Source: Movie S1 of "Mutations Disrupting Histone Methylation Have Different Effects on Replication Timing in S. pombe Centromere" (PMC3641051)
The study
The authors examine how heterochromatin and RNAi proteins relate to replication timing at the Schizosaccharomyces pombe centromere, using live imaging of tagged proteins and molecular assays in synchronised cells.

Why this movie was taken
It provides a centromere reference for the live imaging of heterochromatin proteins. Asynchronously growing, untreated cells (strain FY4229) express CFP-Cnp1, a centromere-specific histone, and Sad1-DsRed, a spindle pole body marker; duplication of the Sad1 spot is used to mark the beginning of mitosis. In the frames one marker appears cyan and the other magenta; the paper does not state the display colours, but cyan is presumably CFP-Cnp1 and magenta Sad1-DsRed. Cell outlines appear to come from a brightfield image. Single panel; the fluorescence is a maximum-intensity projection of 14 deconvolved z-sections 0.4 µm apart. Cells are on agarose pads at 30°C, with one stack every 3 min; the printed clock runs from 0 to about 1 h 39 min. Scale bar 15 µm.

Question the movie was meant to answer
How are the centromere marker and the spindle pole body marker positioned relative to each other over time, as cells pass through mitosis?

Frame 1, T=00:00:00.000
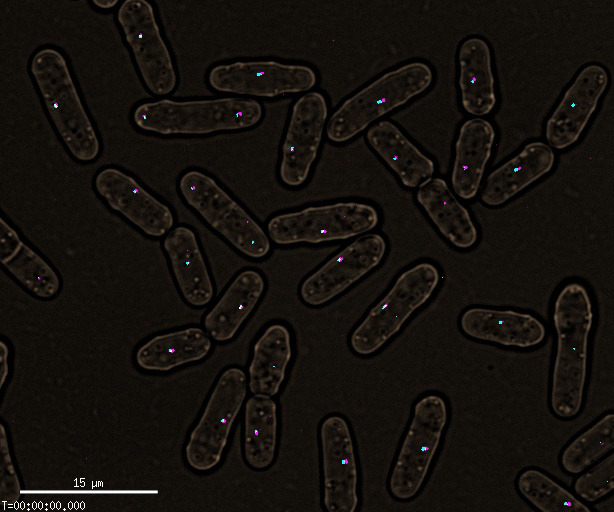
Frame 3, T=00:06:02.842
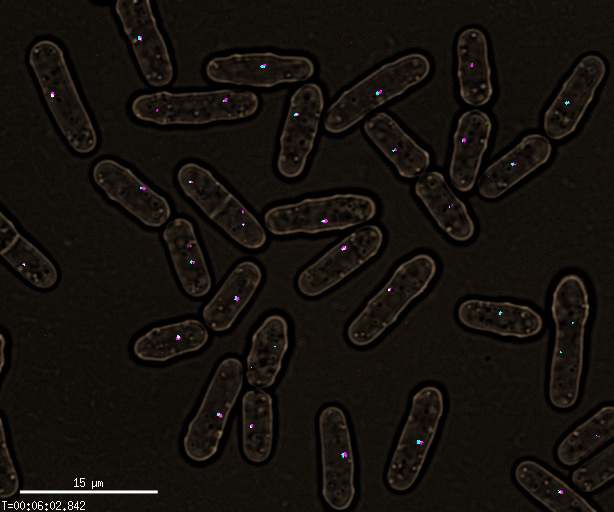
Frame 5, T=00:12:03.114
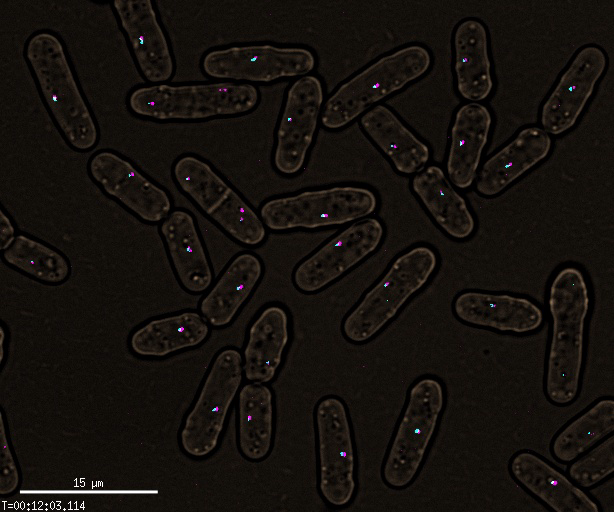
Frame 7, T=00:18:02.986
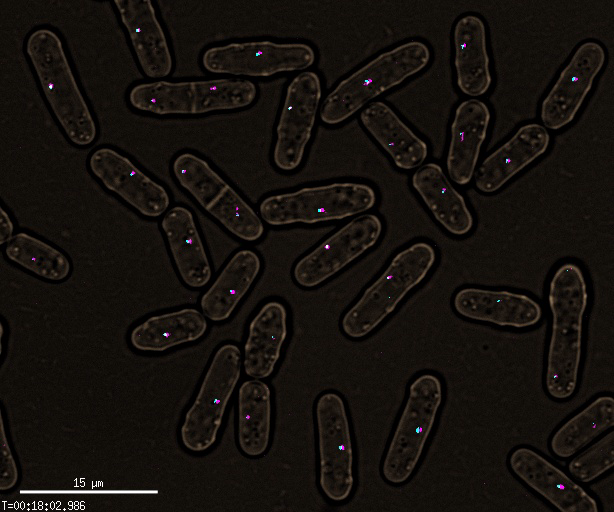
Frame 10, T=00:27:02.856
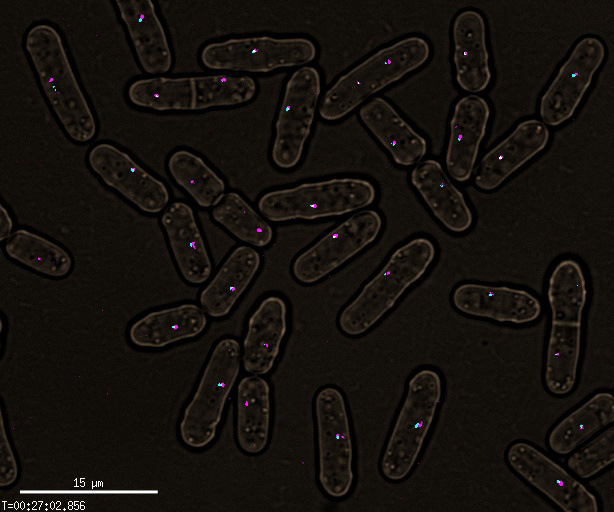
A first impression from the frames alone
One daughter inherits an extra Sad1 focus, keeps a split or flickering Sad1 for the whole movie, and its Cnp1 becomes weak and intermittent. Seen: before separation this daughter has a second Sad1 spot on the septum side of its Cnp1-bearing pole. Afterwards its Sad1 alternates between compact, stretched and double (clearest in frames 11, 16-18, 20, 23-24, 26-27 and 30), spots staying roughly 1-1.5 µm apart at most. No lengthening spindle or septum follows. Cnp1 is beside Sad1 in frames 12-14, but later is a speck or undetected in many frames. Its sister mostly keeps one Sad1 spot. Established: SPBs normally separate only at mitotic entry. Inference: the daughter may have inherited an ectopic Sad1 body in the nuclear envelope, an extra or prematurely separated SPB, or part of the Sad1 after an uneven division; a stalled short spindle is a further, less likely option in a newborn cell. The sister difference and persistence argue against z-stack motion alone.

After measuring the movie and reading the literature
One newborn yeast nucleus keeps a second Sad1 spot
In 1 of 20 newborn yeast cells followed in this movie, a second spot of the spindle-pole protein Sad1 is present before the cell separates from its sister and then stays close beside the first for over an hour, while the fading centromere label is ordinary for newborn cells here.

Each newborn fission yeast nucleus should carry one spindle pole body (SPB), marked by Sad1, with the clustered centromeres (Cnp1) beside it. The reader reported a daughter with an extra Sad1 focus, a lasting split Sad1 signal and loss of Cnp1.

The tests that would name the extra focus cannot be run: there is no core SPB protein, tubulin or nuclear envelope marker and no raw z-stack, and the focus is already there when the movie starts.

What is seen is real but single: 1 of 20 daughters from 10 divisions. Before separation a septum-side Sad1 spot lies up to 1.8 µm from a pole-side one that carries Cnp1. Afterwards Sad1 is long or doubled in most frames: median length 1.07 against 0.57 µm in the sister. Separate spots are resolved in only 7 of 26 late frames, against 0 of 26 in the sister, and 0.5-0.8 µm apart, closer than claimed. Sad1 area is about twice the sister's. The other 19 daughters have no close pairs, though many were followed for fewer frames. The display is saturated, so area is only a proxy.

The Cnp1 part is ordinary. The daughter lacks clear Cnp1 in 17 of 26 frames, but three other daughters do so in 19 or 20 of 26, and Cnp1 fades across the field.

A lasting second focus is also present in movie S2, in one clear cell, though its origin is unseen; 8 of 56 S2 cells are flagged automatically but many are mitotic or at the edge. S3 shows none, without a cell count. FY4229 also carries Rad22-YFP; bleed-through is unlikely but untested in this cell.

The source paper uses Sad1 only to time mitosis; its live-imaging Results and Figure 1 do not mention this. The nearest known result is weak Sad1 puncta on the wild-type nuclear envelope that move and fuse. In ppc89 mutants foci split from an SPB that then dims; here the Cnp1-side spot is no dimmer than the sister's SPB.

By inference, the extra focus is most likely a Sad1 condensate or aggregate beside the SPB (about 50%). Each spot has about one SPB's display area, so an extra or early-separated SPB stays open (about 28%). With one fully tracked cell, this is a modest new case of a known kind.

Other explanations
1. Extra or prematurely separated SPB (about 28%, raised after). For: each spot has about one sister-SPB's area; steady spacing along the cell axis (R=0.84). Against: Cnp1 mainly on one spot, about 2 µm apart already in a septated cell, no spindle. Untested without an SPB marker.
2. SPB fragment split off in anaphase, as in ppc89-4 (about 7%). For: present by septation, one side only. Test: the Cnp1-side spot is not dimmer than the sister's SPB (about 9 against 8 px), whereas parent SPBs dim in ppc89-4. Saturation weakens this test. No ppc89 mutation listed.
3. Motion of one SPB during the z-stack or between channels (about 5%). For: resolved in only 7 of 26 late frames. Against: 0 close-pair frames in each of the other 19 daughters, doubled area, steady axis. Raw stacks would settle it.
4. Rad22-YFP bleed-through (about 7%). FY4229 carries rad22:YFP, and a text search for Rad22 and YFP in the source paper returned nothing. Against: the 575/25, 632/60 filters excite YFP poorly (established knowledge), and the S2 strain, without Rad22-YFP, has a similar pair. Cannot be excluded for this cell.
5. Debris or noise (about 3%).

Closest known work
Nearest: PMC11109203 (opened by passage), Sad1 binding H2A-H2B. Same: endogenous Sad1-GFP has weak puncta on the nuclear envelope besides the SPB focus in more than 82% of cells (2.9 ± 1.2 per cell), moving at about 0.2 µm/min and fusing. Differs: puncta are weak and exchange quickly; the passages read show no focus of SPB-like display size inherited by one daughter.
PMC11708228 (opened by passage), ppc89 mutants. Same: extra SPB foci split from one of two SPBs in anaphase (169 of 280 cells). Differs: mutant, parent SPB dims; long persistence is not described in the passages read.
PMC5981266 (opened by passage), SPB duplication review: new SPB assembles from late G1 and matures by G2; no wide early separation in passages read.
PMC7618776 and PMC10730020 (opened by passage): Sad1-Mis18 recruitment and centromere clustering; no such focus in passages read.
What is left as new: one cell followed from septation in which the extra focus stays with one sister and remains beside the SPB.

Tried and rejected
Cnp1 loss as special to this daughter: rejected; three other daughters are as bad or worse (19, 19 and 20 of 26 frames below 3 px). Post-division spacing of 1-1.5 µm: not supported. Z-motion as sole cause: disfavoured by 0 close-pair frames in the other 19 daughters but not excluded without stacks. Fragmentation with a dimmed parent SPB: not seen, on a saturated display. A frequency for S2: given up, since the 8 of 56 flagged cells mix mitotic, edge and multi-spot cells. Segmentation failed in S3 and early main frames; the first spot detector took brightfield outlines for spots and was replaced by a colour rule.

